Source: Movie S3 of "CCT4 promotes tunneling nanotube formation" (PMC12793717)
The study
CCT4 is a subunit of the chaperonin TRiC and also exists as a monomer. The authors express fluorescently tagged CCT4, described as not incorporated into the chaperonin, in cultured mammalian cells and examine cell-to-cell nanotubes and their cytoskeleton.

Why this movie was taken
It is part of the live imaging of the cytoskeleton in nanotubes. By its caption, it shows Neuro2A (mouse neuroblastoma) cells with GFP-α-tubulin (green) and mCherry-CCT4 (listed as magenta; the frames show red and green). This assignment is unsure: the colour distribution may fit the companion Movie S4 better, in which green would be GFP-CCT4 and red mCherry-EB1, a marker of growing microtubule ends. Single panel, confocal. For the captioned experiment the stated timing is one image every 30 s for 5 min; no clock or scale bar is visible.

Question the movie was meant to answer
How are the green and red proteins distributed in a nanotube, and does that distribution change with time?

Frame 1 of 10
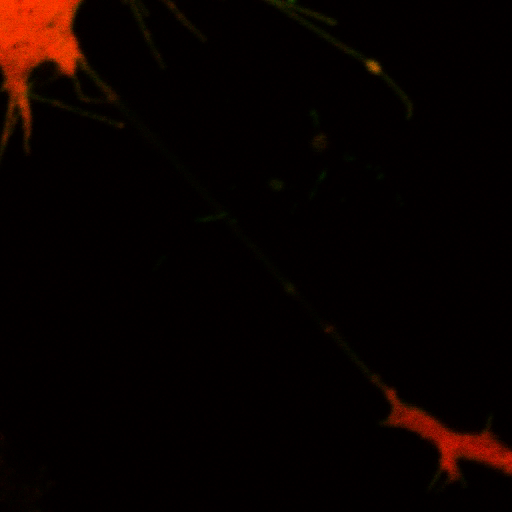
Two neuroblastoma cells are joined, or nearly so, by a very thin, straight thread that runs from protrusions at the edge of a large cell body to the tapered tip of its neighbour's process. In other neuronal cells, tunneling nanotubes are actin-filled membrane bridges that hang above the substrate and carry vesicles [PMC6341166]. CCT4 normally helps TRiC fold actin and tubulin; in melanoma cells, surplus monomer moves to the plasma membrane, binds dynactin and induces protrusions [PMC8578507]. The movie probes whether the tagged proteins enter the nanotube and move there.

The mCherry protein fills both cells as a soluble pool but is scarce in the thread except at small swellings. The GFP protein is several-fold richer, relative to mCherry, in the thread and in both cells' slender protrusions than in the cell bodies. A membrane-associated protein would do this, because thin structures have much surface and little volume; that suits GFP-CCT4 better than tubulin, although no EB1-like comets settle the assignment.

The thread is not uniform. Between its two swellings lies a fainter link, while the stretch from the mCherry-rich swelling to the neighbour carries more of both proteins, as if protrusions from the two cells met there. The thread blurs toward the large cell, probably because it leaves the focal plane, as a suspended bridge would. Another protrusion, ending freely, has a bead containing both signals.

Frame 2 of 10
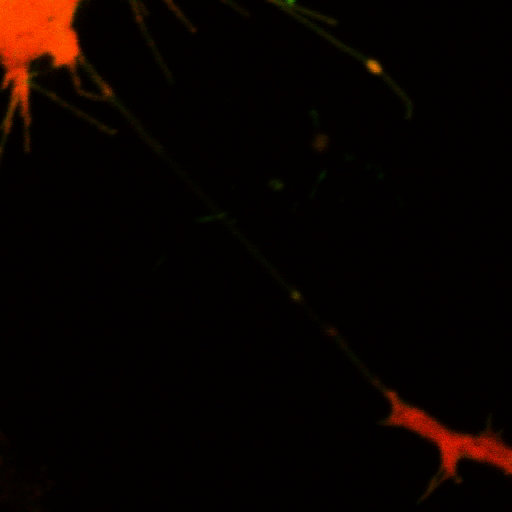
The thread's contents shift while its span holds. The mid-thread swelling containing both proteins has slid a short way toward the neighbour, and the mCherry-rich swelling ahead has advanced about half as far. The bead on the free-ending protrusion and the fragments on the substrate stayed put, so this is not field drift. Unequal movement suggests that the swelling travels along the thread, perhaps as motor-carried cargo or a membrane bulge driven by tension or fluid pressure; one step cannot separate these.

The mid-thread swelling more than doubles in signal, but the stationary bead and fragments also brighten by roughly two-fifths, so part of that is a better focus or brighter image rather than protein entry. Near the large cell, a brighter stretch of thread now ends abruptly beyond the anchoring junction. It may be a second strand from that cell lying along the thread, or a thicker part of the thread. The junction has drawn slightly toward the cell body.

Nearby protrusions remodel independently: one lengthens, another shortens and a third swings sideways, as actin-driven filopodia do. The neighbour's process also extends a side protrusion, now containing mCherry protein. No comets appear, so the marker assignment remains open.

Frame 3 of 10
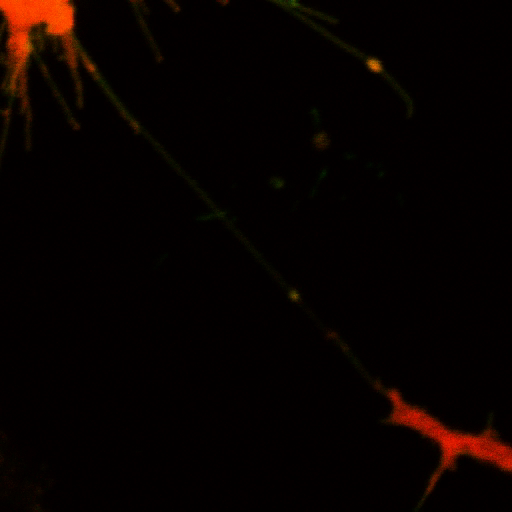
The large cell pulls back its edge, and the thread's attachment is remodelled without breaking. The curved protrusion that met the thread now ends freely, so that contact was released, leaving a single root. The brighter, mCherry-containing stretch along the root still ends abruptly, now at a slightly hooked tip, and that end has moved toward the cell by about as much as the edge retreated. This favours a separate strand of the large cell lying along the thread and being drawn in with it, probably by actomyosin contraction, though retrograde actin flow would look similar. The thread is also sharper here, as a bridge returning to focus would be.

The mid-thread swelling has stalled along the thread, weakening the idea of steady transport toward the neighbour. The pull therefore did not drag the whole thread. The swelling gains nearly half again in both signals while the stationary bead and fragments hold steady, so it may be gathering protein or membrane, although its own rise into focus could do the same. Ahead, the mCherry patch spreads toward the neighbour, showing local redistribution but not transfer.

Several of the large cell's filopodia retract or swing, while the neighbour's side protrusion lengthens.

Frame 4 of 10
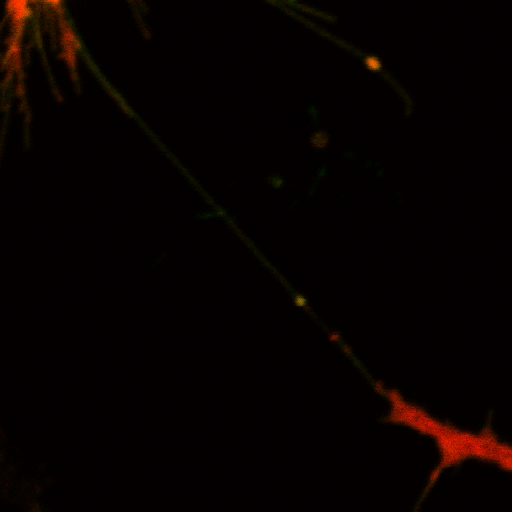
The large cell keeps withdrawing, and its main mass has almost left the field, yet the thread holds. Some slender protrusions keep their tips in place as the body retreats, so they now resemble retraction fibres anchored to the substrate. Others shorten, as weaker adhesion would allow. The brighter strand along the thread's root withdraws again by a similar step, and the root now curves with it toward the retreating edge. A strand adhering to the thread and pulling it sideways could bend it so, though slack or a local hold would too.

The mid-thread swelling moves toward the neighbour again, opposite to the withdrawing strand and to slight field drift, so dragging by the large cell cannot explain it. It again gains about half its signal, as does the thread behind it, while the stationary bead does not brighten; filling or a rise into focus could do this. The faint link just ahead of the swelling carries clearly less of the GFP protein than the thread behind, so the swelling sits at the front of a fuller stretch. It may therefore be the tip of an advancing protrusion, as well as motor-driven cargo or a pressure-driven bulge.

The mCherry patch ahead condenses into a compact spot and advances less, so the gap narrows without visible transfer.

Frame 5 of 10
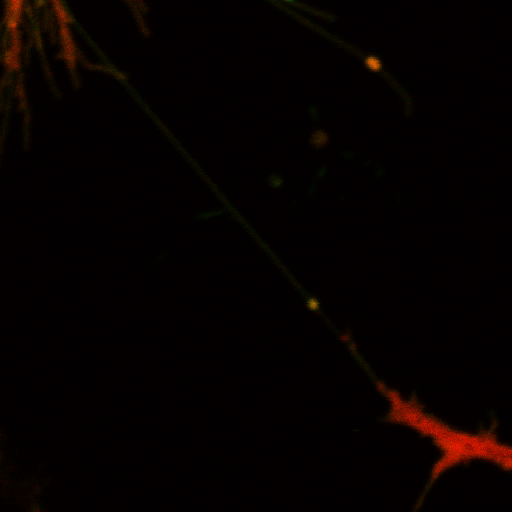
The large cell's strand peels away from the thread's root, and the thread swings sideways as a unit and straightens. The strand now crosses from a nearby protrusion to meet the thread at an angle, its mCherry-containing end reaching just past it. That end lies one further similar step toward the cell from where the brighter stretch ended before, so it is most simply the same strand, still held near its tip; a new filopodial contact is less likely. Unzipping of the base would free the thread to straighten under tension. The fainter, GFP-richer root it leaves exposed resembles the rest of the thread. In other neuronal cells, nanotubes can likewise be bundles of thinner tubes [PMC6341166].

The thread's middle moves off a small fragment that stays on the substrate, and its swellings shift with it, while its neighbour-side attachment barely moves. A bridge free of the substrate and pivoting between anchors would do this.

Part of the mid-thread swelling's movement is this swing, but it also advances toward the neighbour, further than the mCherry spots ahead, and the gaps shorten. Transport, protrusion growth or local shortening could explain that. No transfer is visible. The neighbour sprouts a short new protrusion near its tip, and its older side protrusion bends.

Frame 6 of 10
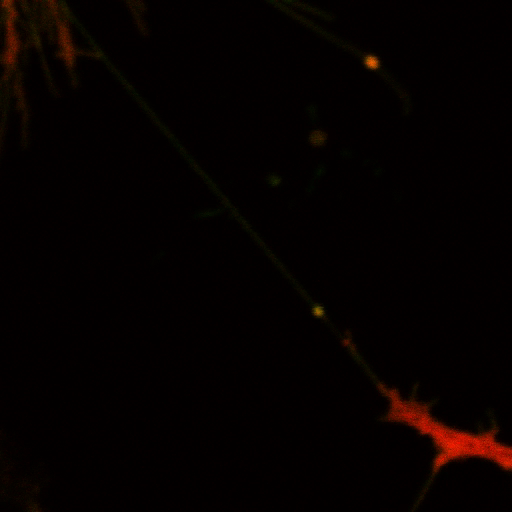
The large cell's side strand shortens again, and its contact slides up the thread toward the root instead of detaching, in a step similar to its earlier ones. The strand now leaves the thread more squarely. Its steady withdrawal fits a retracting filopodium whose tip still grips the thread. Tension in a shared membrane junction would also slide the contact; between growing axons, adhesion competing with tension moves such junctions in minutes [PMC5478281].

Meanwhile the mid-thread swelling advances toward the neighbour, opposite to both the junction and slight field drift. The thread hardly swings this time, so this is clearer movement along its length and favours transport, a travelling bulge or an advancing protrusion tip. The link just ahead of it stays fainter than the thread on either side. The mCherry spots ahead also advance, but less, and nearly merge beside a tiny side projection, which leaves the thread where its fuller neighbour-side stretch begins; the gap narrows again without transfer.

The neighbour's tip holds, while two slender protrusions with relatively little mCherry lengthen beside it, probably by actin polymerization. No comets appear.

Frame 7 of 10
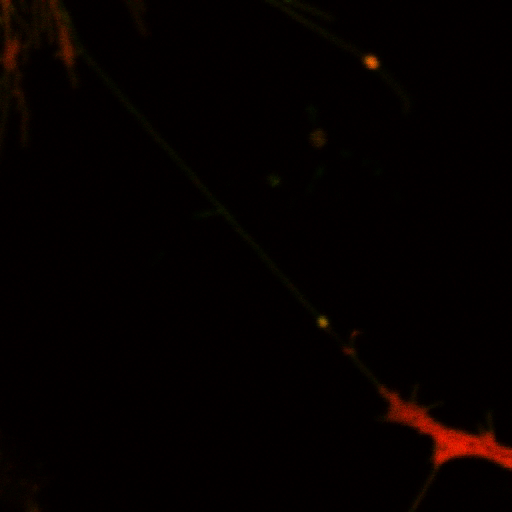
The thread's Y-junction has zipped up at the large cell's side. The short strand is gone, and the thread now leaves almost directly beside the protrusion that held it, having swung toward that protrusion while its neighbour-side attachment stayed put. A retracting filopodium hauling the thread in would do this, as would membrane tension pulling the junction to its base. The swing also brings the middle back against the substrate fragment it had left.

The mid-thread swelling advances again, and the mCherry spot ahead follows by a smaller amount while the neighbour's tip holds. This graded motion could mean that the stretch of thread is shortening or being reeled in, though independent transport or an advancing tip remains possible.

Beside the mCherry spot, the tiny side projection has become a hooked branch with mCherry near its end. The branch leaves just where the fuller neighbour-side stretch gives way to the faint link. It may be the neighbour's own protrusion, its free end peeling off the link as its base slides toward the neighbour, or a new side branch growing by actin polymerization. No transfer is visible.

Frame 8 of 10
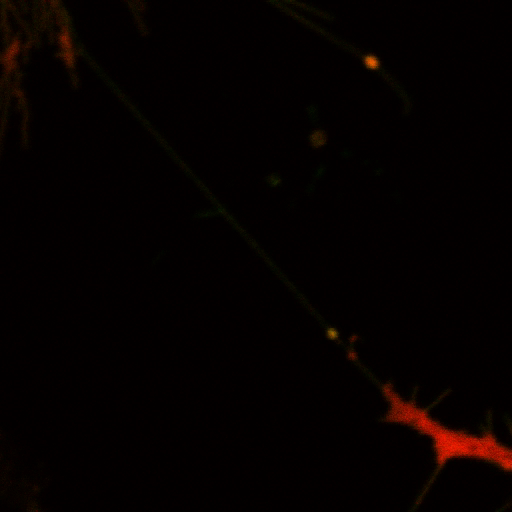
The mid-thread swelling moves toward the neighbour again, while the root and the stretch touching the substrate fragment hold still. This advance therefore needs no swing of the whole thread, and it runs along a stretch that is straight and steady. The mCherry spot ahead follows by less than half the distance, so the gap keeps shrinking. Either the swelling travels faster than the spot, as motor-driven cargo or a membrane bulge would, or this stretch of thread is being reeled toward the neighbour. The neighbour's tip reshapes and shifts only slightly, so its retraction cannot explain the swelling's advance. Neither swelling has entered it.

The hooked branch shortens to a compact mCherry spot held close to the thread. That weakens the idea of sustained outgrowth and better suits a transient filopodium or a strand collapsing under membrane tension.

One of the neighbour's slender protrusions lengthens and straightens, probably by actin polymerization. The large cell's side stays quiet, consistent with the zipped-up junction having settled.

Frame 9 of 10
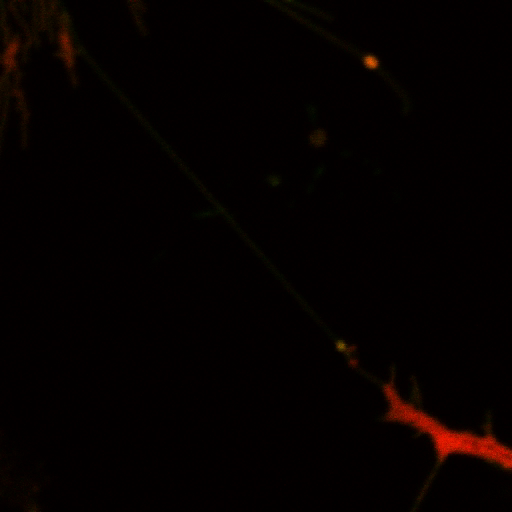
The mid-thread swelling nearly catches the mCherry spot ahead, again advancing about twice as far while the large cell's side stays still. The spot's side branch folds back toward the thread, so swelling, branch and spot now form one tight cluster, still short of the neighbour's tip. The swelling may be meeting the branch's base, where a membrane junction could slow it, but contact does not show that contents mix, and each keeps its own protein balance.

The thread now bends slightly at the cluster, where it ran nearly straight before. A travelling swelling alone would not require this; slack in the last stretch, a sideways pull or a local hold on the substrate could produce it. That makes simple reeling-in by a taut thread less convincing.

The neighbour's tip grows a new slender protrusion beside the thread's attachment, probably by actin polymerization. Its longest protrusion is gone, and the one next to it is longer and broader at its base, so the former retracted or swung over and joined it.

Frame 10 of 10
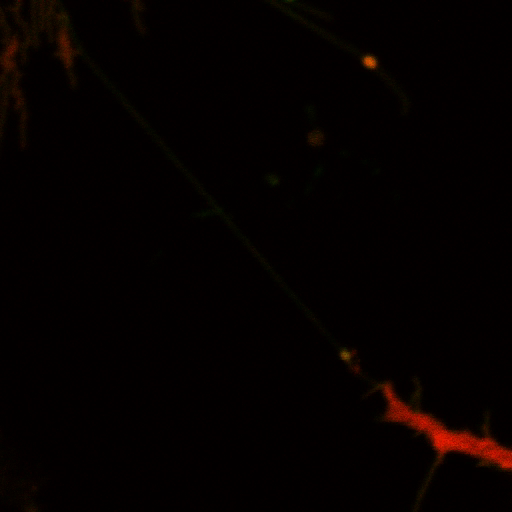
The mid-thread swelling and the mCherry spot ahead now move toward the neighbour more nearly as a unit, with the folded branch still between them. The spot covers about three quarters of the swelling's distance, more than in recent steps, so the two may now be coupled at the branch's base, although each keeps its own protein balance. The neighbour's tip and the large cell's side hold, so neither retraction nor a general swing drives the advance.

The last stretch shortens and bends more sharply while the longer stretch stays straight. This fits poorly with a single taut tube and suggests slack or a sideways hold at the cluster. Perhaps the cluster marks where the large cell's thread meets a fine protrusion from the neighbour, and slides along it.

The neighbour's newest protrusion has swung across its tip or been replaced. By the end, protein-rich swellings have moved along the thread, but none has visibly entered the neighbour, and the absence of comets leaves the marker assignment open.

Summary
A thin thread, probably a tunneling nanotube, spans two neuroblastoma cells and stays in place while its anchors and contents are remodelled. Times assume the stated 30 s interval, starting at 0. From 0 to 1.5 min the large cell withdraws, probably by actomyosin contraction, leaving slender protrusions behind; the thread loses one contact and keeps another. From 0.5 to 2.5 min the end of a second, mCherry-containing strand lying along the thread's root withdraws toward that cell in similar steps. At 2 min the strand's base peels off and the thread swings and straightens; by 3 min the strand is gone and the junction has zipped up to the cell side, as a retracting filopodium or membrane tension would produce.

Meanwhile, a swelling containing both proteins moves toward the neighbour over about a fifth of the visible span, pausing at 1 min and then advancing until 4.5 min. An mCherry-rich spot ahead moves a little over half as far, so the gap falls to about a third and the two close into a cluster beside a folded branch. Motor transport, a travelling membrane bulge, growth of a swollen-tipped protrusion or local reeling-in could drive this. The neighbour extends and withdraws filopodium-like protrusions. Nothing visibly enters its tip, and continuity between the cells remains unproven.

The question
The movie answers this partly. Both proteins occur in the thread, but unevenly: relative to mCherry, the GFP protein is several-fold richer in the thread and in slender protrusions than in the cell bodies, as a membrane-associated protein would be, whereas the mCherry protein behaves like a soluble pool and is scarce in the thread except at swellings (frames 1, 3). The distribution changes. The mixed swelling gains about two-fold in both signals from 0.5 to 2 min (frames 2–5) while a stationary bead and substrate fragments do not brighten; it may accumulate material, though a rise into focus could contribute. Later it stays bright as the thread beside it fades, so it stands out more (frames 5–10). It also closes on the mCherry spot, each keeping a distinct protein balance (frames 6, 8, 10). Some GFP fading occurs throughout.

No filament pattern or EB1-like comets identify the markers, though 30 s sampling could miss comets. The companion film captioned as mCherry-EB1 with GFP-CCT4 shows no comets in the inspected frames either, and its faint GFP-channel signal closely follows mCherry, as bleed-through would. That would be compatible with exchanged captions but does not prove it, so neither CCT4's location nor microtubule behaviour can be assigned.

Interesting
1. The thread may be two protrusions meeting end to end. A faint link separates the mixed swelling from the mCherry spot, with fuller stretches on either side; a branch leaves where the neighbour-side stretch begins (frames 6–8), and the last stretch bends there (frames 9, 10). The swelling could then be the large cell's advancing tip. Confidence is moderate. Protein balance cannot assign the swellings to a cell, because it follows thinness in both cells. Differently coloured membranes in each cell, followed by electron microscopy, would test it.

2. The mixed swelling covers more ground than the spot ahead while the large cell's side is quiet (frames 8–10). The unequal movement is clear; active cargo transport is only a guess. Faster imaging in several focal planes with a vesicle marker, photobleached reference marks on the thread, and acute dynein, kinesin or myosin inhibition would separate cargo, bulge, tip growth and reeling.

3. A strand bundled with the thread withdraws, peels and zips toward the large cell (frames 2–7), so a nanotube's anchor can move without breaking it. The withdrawal and zipping are fairly clear, their cause uncertain. Membrane-tension probes, laser cutting of the strand and actin inhibition could distinguish tension from filopodial pulling.

